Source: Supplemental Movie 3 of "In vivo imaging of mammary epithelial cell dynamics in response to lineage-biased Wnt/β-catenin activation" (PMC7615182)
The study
The authors switch on a stabilised form of β-catenin, which activates Wnt signalling, in either luminal or basal mammary cells of living mice, and follow the cells by multiphoton microscopy through an imaging window implanted over the fourth mammary gland.

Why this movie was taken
It is a short-term time-lapse of the luminal model (N1Cre/β-cat) in an anaesthetised pubertal female, among the recordings of early times after tamoxifen (up to about 72 h). Green is membrane GFP in Notch1-expressing luminal cells that have recombined, and their progeny; it is used as an indicator of mutant β-catenin. Red is membrane tdTomato in non-recombined mammary epithelial cells. Single panel; no clock or scale bar is visible in the frames seen. The caption gives a total length of 16 h 30 min and the methods give one stack every 30 min; the file has only 25 frames, so the exact frame spacing is unsure.

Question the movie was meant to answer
How do the green cells behave over hours, in position, shape and number, and what does the surrounding epithelium look like?

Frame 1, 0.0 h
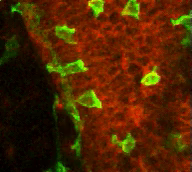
Mature mammary ducts are two-layered, with luminal cells facing the lumen and contractile basal cells outside them, against basement membrane and fatty stroma. In puberty they grow from end buds, where an outer cap layer covers body cells about four to six deep (PMC5488158). Here the epithelium runs six or more cell widths in from the margin with no clear lumen, so this may be a multilayered end bud or a duct wall cut obliquely. Wnt signals normally act by sparing β-catenin from degradation. Cre in Notch1-expressing luminal cells produces a stabilised form that no longer needs the signal, and the film asks whether this soon changes how those cells move, change shape or multiply. Membrane GFP reports recombination at the reporter, so it stands in for mutant β-catenin without measuring it.

At this point the mutant cells are a sparse mosaic: roughly ten GFP-positive cells, mostly single, sit within a continuous mesh of tdTomato-outlined cells, with no large clones. Several are angular, and some extend short processes between neighbours; one near the duct margin is drawn out toward the edge, while another is compact with a single stub. Whether these processes are motile cannot be told from one frame. Some GFP cells also show tdTomato, probably protein left from before recombination or signal from overlapping neighbours. Thin GFP-positive strands along the margin and in the dark stroma may be non-epithelial, perhaps endothelial, since Notch1 is also expressed there.

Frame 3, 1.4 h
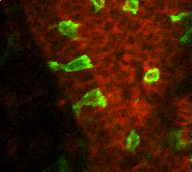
The mutant cells are holding their places in the epithelium while their outlines change at the edges. The same scattered GFP-positive cells keep roughly the same spacing, with no division or clear neighbour exchange. The cell drawn out toward the duct margin keeps its broad body inward and a thin neck ending in a knob at the margin. The triangular cell below it now shows a similar neck, which reaches the margin by 0.7 h and ends in a small forked foot by 1.4 h. This shape suggests luminal cells reaching between basal cells toward the basement membrane, either as a standing contact or as a new protrusion.

The compact cell loses its stub and becomes rounder, and the cell nearest the lower margin loses its side process. Retraction would explain both, but the strands along the margin and in the stroma fade together, so the optical plane probably shifted, and some processes may simply have left or entered it. That joint loss also suggests the strands lie at a different depth from the luminal cells, consistent with a non-epithelial origin.

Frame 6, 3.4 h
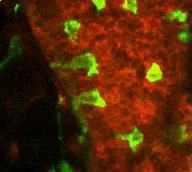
The mutant luminal cells are still reshaping in place: the same scattered cells persist, with no division and no clear change of neighbours. Their inward ends are the most active. The upper cell of the pair reaching the margin keeps a flat inner face until 2.8 h, then by 3.4 h pushes a short, notched lobe along its neighbours while its marginal knob dims and thins. The triangular cell's inner corner gradually becomes a blunt lobe. Local actin-driven protrusion against yielding junctions would probably produce this, though tilting of the cell through the plane could contribute.

The compact cell regains its stub, and the cell nearest the lower margin its side process, by 2.1 h, just as the margin strands return. That favours the earlier focus shift over true retraction. The side process then lengthens and the stub broadens, so some real extension may follow. Without unmutated labelled cells for comparison, this shape change cannot be credited to β-catenin.

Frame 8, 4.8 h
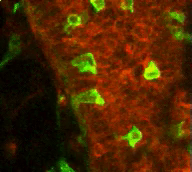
One mutant luminal cell is now rounding up while another seems to let go of the duct margin. The GFP-positive cell near the upper margin goes through a ragged, wider outline at 4.1 h to a smooth ring by 4.8 h, with its body shifted and a thin tail left behind. Beside the ring, on the side away from the margin, lies a dim, smooth GFP-positive lobe. Rising cortical tension would round a cell this way, possibly before mitosis, and the lobe could be a bleb, part of the cell at another depth or a second small cell; no cleavage is visible, and early extrusion could look similar. An unrecombined tdTomato cell near the lower margin also appears as a ring from 4.1 h, so rounding may not be specific to mutants.

The upper cell of the marginal pair loses its neck stepwise, while its inner lobe widens along its lower side. Its partner keeps its marginal foot, which favours true retraction. However, the margin strands and the lowest cell's side process also fade, so a focus shift probably contributes. The remaining mutant cells hold their places.

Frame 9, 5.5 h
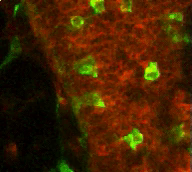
One mutant cell is edging inward while most of the others keep their places, and much of this interval's apparent reshaping probably comes from sampling at another depth. Both cells of the marginal pair dim together: the upper one becomes a small, bright, ring-like profile within a faint outline, with a separate knob at its inner corner, while its partner fades except for its own inner corner and a dim marginal end. A luminal cell's cross-section varies along its height, so a shifted plane could give this pattern, though contraction of the upper cell is possible. This weakens the earlier case for true neck retraction.

The rounded cell near the upper margin stays a ring, loses its tail and lies about a quarter of a cell width farther from the margin. The dim lobe beside it is replaced by a fine GFP-positive link toward the mutant cell above. No cleavage is visible, so mitosis remains unproven. Local remodelling is more credible in the compact cell, whose pointed stub becomes a blunt lobe, and in the lowest cell, whose processes look thicker and more lobed, because both stay bright. The tdTomato ring near the lower margin is now an indistinct patch, with no visible daughters.

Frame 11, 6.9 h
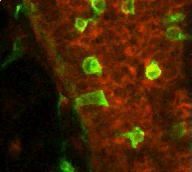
The mutant luminal cells are still changing shape without a clear division, and one is now more contracted than its neighbour. The partner cell of the marginal pair brightens back to a full wedge still joined to the duct margin. The upper cell brightens too, yet passes from a tapered profile at 6.2 h to a rounded one at 6.9 h with no neck. With its partner's foot and the margin strands in view, true neck retraction is again the better reading, though tilt could still hide a thin process.

The cell near the upper margin is still a ring at 6.2 h, with a dim, rounded lobe beside it again; by 6.9 h it is small and angular, joined by a thin link to a faint knob near the mutant cell above. Since 4.1 h it has moved roughly half a cell width inward. Transient rounding and re-extension would fit, through cortical tension and actin protrusion, but a dim daughter lying partly out of plane cannot be excluded. The compact cell's stub shortens, while the lowest cell's side process becomes slimmer and longer, so retraction and extension are not coordinated across the mosaic. On the far side, the lower of two GFP-positive cells opens into a large, thin-rimmed ring, probably as the plane cuts its body.

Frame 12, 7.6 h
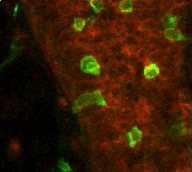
The mutant luminal cells keep their places and still do not divide; most of this interval's change probably reflects a different depth through them. The lowest cell loses its long side process, the small cell's link toward the mutant cell above dims, and the margin strands fade, the same joint loss seen in earlier focus shifts, so process retraction is not established. The compact cell now shows a GFP-positive rim around a darker interior, as expected when the plane cuts its body rather than its upper surface. In the upper cell of the marginal pair, a bright inner contour sits within a fainter outer outline: probably a folded surface or two levels of one cell, not two daughters.

The partner cell stays bright, and its wedge bows into an arch with a concave lower face while its foot remains at the duct margin. That could be real bending as neighbours press or its own cortex contracts, but tilt could contribute. It still argues for a persistent marginal contact.

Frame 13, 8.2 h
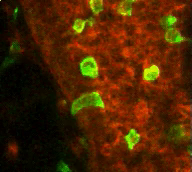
The mutant luminal cells again change outline without leaving their places, and none has visibly divided. The upper cell of the marginal pair is now a compact, blunt body with a strong GFP-positive rim and a dark crescent inside; its inner contour has merged with the lower rim and its inner corner has drawn in. One continuous outline supports a single folded or obliquely cut cell over two daughters. Its rounding may reflect cortical contraction, but it has no visible link to the margin.

The partner keeps its arch, and its marginal end is broader and brighter, so the bend and contact have lasted at least two time points and are probably real cell shape. The compact cell's rim fills in and gains a notched, two-lobed outline, perhaps its stub over the body rather than cytokinesis. The small cell's knobbed link returns, favouring a depth change over retraction at 7.6 h. Because tdTomato brightens too, the stronger GFP need not mean more reporter.

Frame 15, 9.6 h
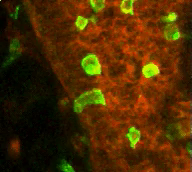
The mutant luminal cells remain undivided and in place; their small joint displacement with the tdTomato mesh is tissue drift, not migration. The compact cell still has two lobes at 8.9 h, but by 9.6 h they merge into one rounded, dome-like profile. That argues against cytokinesis and fits a stub drawn back into the body, or one now lying over it.

The upper cell of the marginal pair stays a single body: its dark crescent widens at 8.9 h, then partly fills as one inner corner becomes pointed. This looks like one cell sampled at slightly different heights, with perhaps some cortical reshaping. Its partner keeps its arch; its marginal end dims, then returns as a blunt, squared foot, so the contact has probably persisted.

On the far side of the field, the lower cell of another GFP-positive pair loses its fine tail and looks rounder. Retraction is possible, but the tail was already faint and may have left the plane. The small cell keeps its knobbed link and is angular again.

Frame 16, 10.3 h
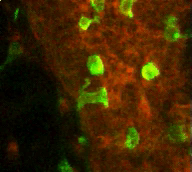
The partner cell of the marginal pair has changed shape most: its arch is now a thin bar with flared ends, its inner end reaches both ways along its neighbours, and a slim, knobbed GFP-positive process runs from its marginal end toward the upper cell. This probably combines actin-driven protrusion with a new depth through a branched cell. The process could instead be a buried part of the upper cell's old neck, since the two overlap here.

A depth change is likely because the mutant cells nearest the margin shift slightly inward while those farther in barely move, as expected when the plane cuts a curved duct wall differently. The upper cell also narrows and its dark crescent fills in, the lowest cell becomes a smooth oval without its tail, and the compact cell looks rounder and broader. In the far pair, the lower cell's fine tail is visible again, which weakens the retraction suggested at 9.6 h. No mutant cell has divided or left its place.

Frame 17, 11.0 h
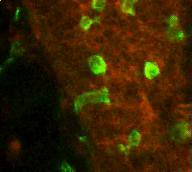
The mutant luminal cells largely keep the profiles that appeared at 10.3 h rather than returning to their earlier ones, so the plane has probably stayed at its new depth. The tdTomato mesh also differs from the one seen up to 9.6 h, which argues against reshaping by the mutant cells alone. The partner cell of the marginal pair is concave below again, with a foot curving to the duct margin, but keeps a notched, flared inner end, and its slim knobbed process has gone. That process may have been a brief protrusion or a structure that left the plane. The cell's span is longer, as its ends lie farther apart, through real stretching or a plane that takes in more of the foot.

The lowest cell remains a smooth oval, now with a beaded, knobbed piece beside its lower end; its earlier side process left the body higher up, so this may be another branch. The upper cell regains a darker interior within one outline, but not its earlier crescent. The compact cell changes from rounded to flat-sided without a stub; it stays bright, so local cortical remodelling is plausible. The far pair's fine tail disappears again, as expected of a process near the edge of the plane. No mutant cell has visibly divided.

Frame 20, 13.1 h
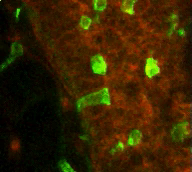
The mutant luminal cells still hold their places and do not visibly divide, but the partner cell of the marginal pair has settled into a new outline. Its notched inner end becomes a straight, GFP-rich face by 11.7 h and stays so through 13.1 h, turning the arch into a wedge that still reaches the duct margin. That persistence suggests real straightening, probably from tension along the junctions with its inner neighbours. The upper cell likewise becomes more angular, with a flatter lower face.

The compact cell lengthens at each time point: its flat end begins to peak by 12.4 h and is a short, notched lobe by 13.1 h. Its width stays the same and its body stays bright, so local protrusion is plausible, though a stub entering the plane is not excluded. The lowest cell's side piece fades at 11.7 h and returns as a separate knobbed piece, more likely a branch joined out of plane than a daughter. The far pair's large ring collapses into a thin strand and an isolated knob, through tilt, depth change or possibly cell fragmentation.

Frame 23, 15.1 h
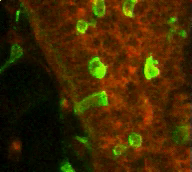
The mutant luminal cells still hold their places, and one is now clearly extending. The compact cell's short lobe persists from 13.1 h and lengthens at each time point into a pointed process with a side knob by 15.1 h. Its body stays bright, so actin-driven protrusion is now more likely than a stub merely entering the plane.

In the upper cell of the marginal pair, a dark hollow opens and widens beneath a thin GFP-positive rim, while the opposite side stays bright. One outline encloses both, suggesting unlabelled cell interior beside an obliquely cut or folded membrane, not division. A deeper or tilted section probably contributes, since the tdTomato-lined duct edge also sharpens. The partner keeps its straight inner face and marginal contact.

The lowest cell's side piece passes through a hook into a small ring, so it has an interior; a small separate cell is now harder to dismiss, although no cytokinesis was seen. The far pair's remnants persist, giving no support for progressive fragmentation.

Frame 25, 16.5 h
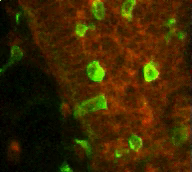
The mutant luminal cells end the film with no visible division, but not all in their original places. The upper cell of the marginal pair and the small cell near the upper margin both lie roughly one cell width farther from the margin than at 0 h, while the partner cell and its inner face show no such shift. This could be limited inward movement or, because the section changed too, leaning cells cut at another height.

The compact cell's process shortens to a ragged top by 15.8 h, then leaves little more than a dim haze above a rounded-triangular GFP-positive rim by 16.5 h. Retraction is plausible, but the newly dark interior suggests a deeper cut through the body, so the extension noted at 15.1 h was at best transient and may partly have been a depth effect.

The lowest cell's side ring collapses to a bright knob with a faint strand toward the oval body, which again favours a branch over a separate cell. The partner cell keeps its marginal contact as its lower edge becomes clearer, closing the outline of one elongated cell. The upper cell keeps its hollow within a single outline. Just outside the lower margin, a GFP-positive wedge is longer and brighter, probably a stromal structure returning to the plane. Without labelled control cells in this field, β-catenin's contribution remains untested.

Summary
Mammary ducts keep luminal cells facing a lumen and basal cells outside them; in puberty they grow from multilayered end buds. Cre in Notch1-expressing luminal cells produces stabilised β-catenin and membrane GFP, so GFP marks probable mutants scattered through tdTomato-positive neighbours. With no clear lumen in view, an end bud and an obliquely cut duct are both possible.

Of about ten GFP-positive cells, seven stay clear through 16.5 h, one stays dim, and a pair on the far side dwindles to remnants between 11 and 13 h. No division is visible. The upper cell of the pair near the margin began with a neck reaching the margin, lost it by about 4.8–6.9 h, and was compact from 8.2 h onward. Its partner gained a marginal foot by 1.4 h, arched around 7.6–11 h, then straightened into a wedge. A small cell near the upper margin was a ring at 4.8–6.2 h, then became angular. This cell and the upper marginal cell both ended roughly one cell width farther from the margin.

The section also changed. The largest step fell between 9.6 and 10.3 h, when the tdTomato mesh changed too and did not return, so several lasting shape changes may be depth effects.

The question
The movie answers partly. Most GFP-positive cells stay near the same neighbours while repeatedly changing outline, and none visibly divides or forms a clone. The 0.0, 4.8, 8.2 and 16.5 h frames show this best. In normal pubertal tissue, end-bud cells are highly motile and divide, while ductal cells are almost static (PMC8217050), so slow movement cannot be judged without knowing the structure. Most Notch1-labelled cells are Ki67-positive at puberty (PMC4331521), which makes the lack of visible division notable, but one plane could miss a daughter.

The tdTomato-positive epithelium remains continuous beside a recognisable margin. In the study's film of luminal cells without the mutation, GFP-positive cells in an end bud also reach toward the margin and shorten that process within 6 h. These shapes are therefore not specific to mutant β-catenin, whose effect remains unknown.

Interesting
First, the upper marginal cell loses its neck, rounds and shifts inward, while its partner keeps its foot. This could mean loss of basal anchorage, normal end-bud movement or early extrusion. I am moderately sure of the shape change and unsure of its cause. Full stacks with laminin and E-cadherin staining, compared with GFP-only controls, would test it.

Second, the small cell near the upper margin rounds for at least 1.4 h with a dim lobe beside it at 4.8 and 6.2 h, then becomes angular with a knobbed link. It could be a pulse of cortical contraction, a division with one daughter out of plane, or sampling at another height. Confidence is low. A nuclear or cell-cycle marker with a myosin reporter would separate these.

Third, a GFP-positive cell in the stroma keeps a body and a thin tail in most frames. It may be endothelial: GFP-positive, vessel-like tubes lie outside the epithelium in the study's other Notch1-Cre films, with and without the mutation. Cre could then also alter β-catenin outside the epithelium. I am fairly sure it lies outside the epithelium and unsure of its identity. CD31, keratin and β-catenin staining of the imaged region would test this.

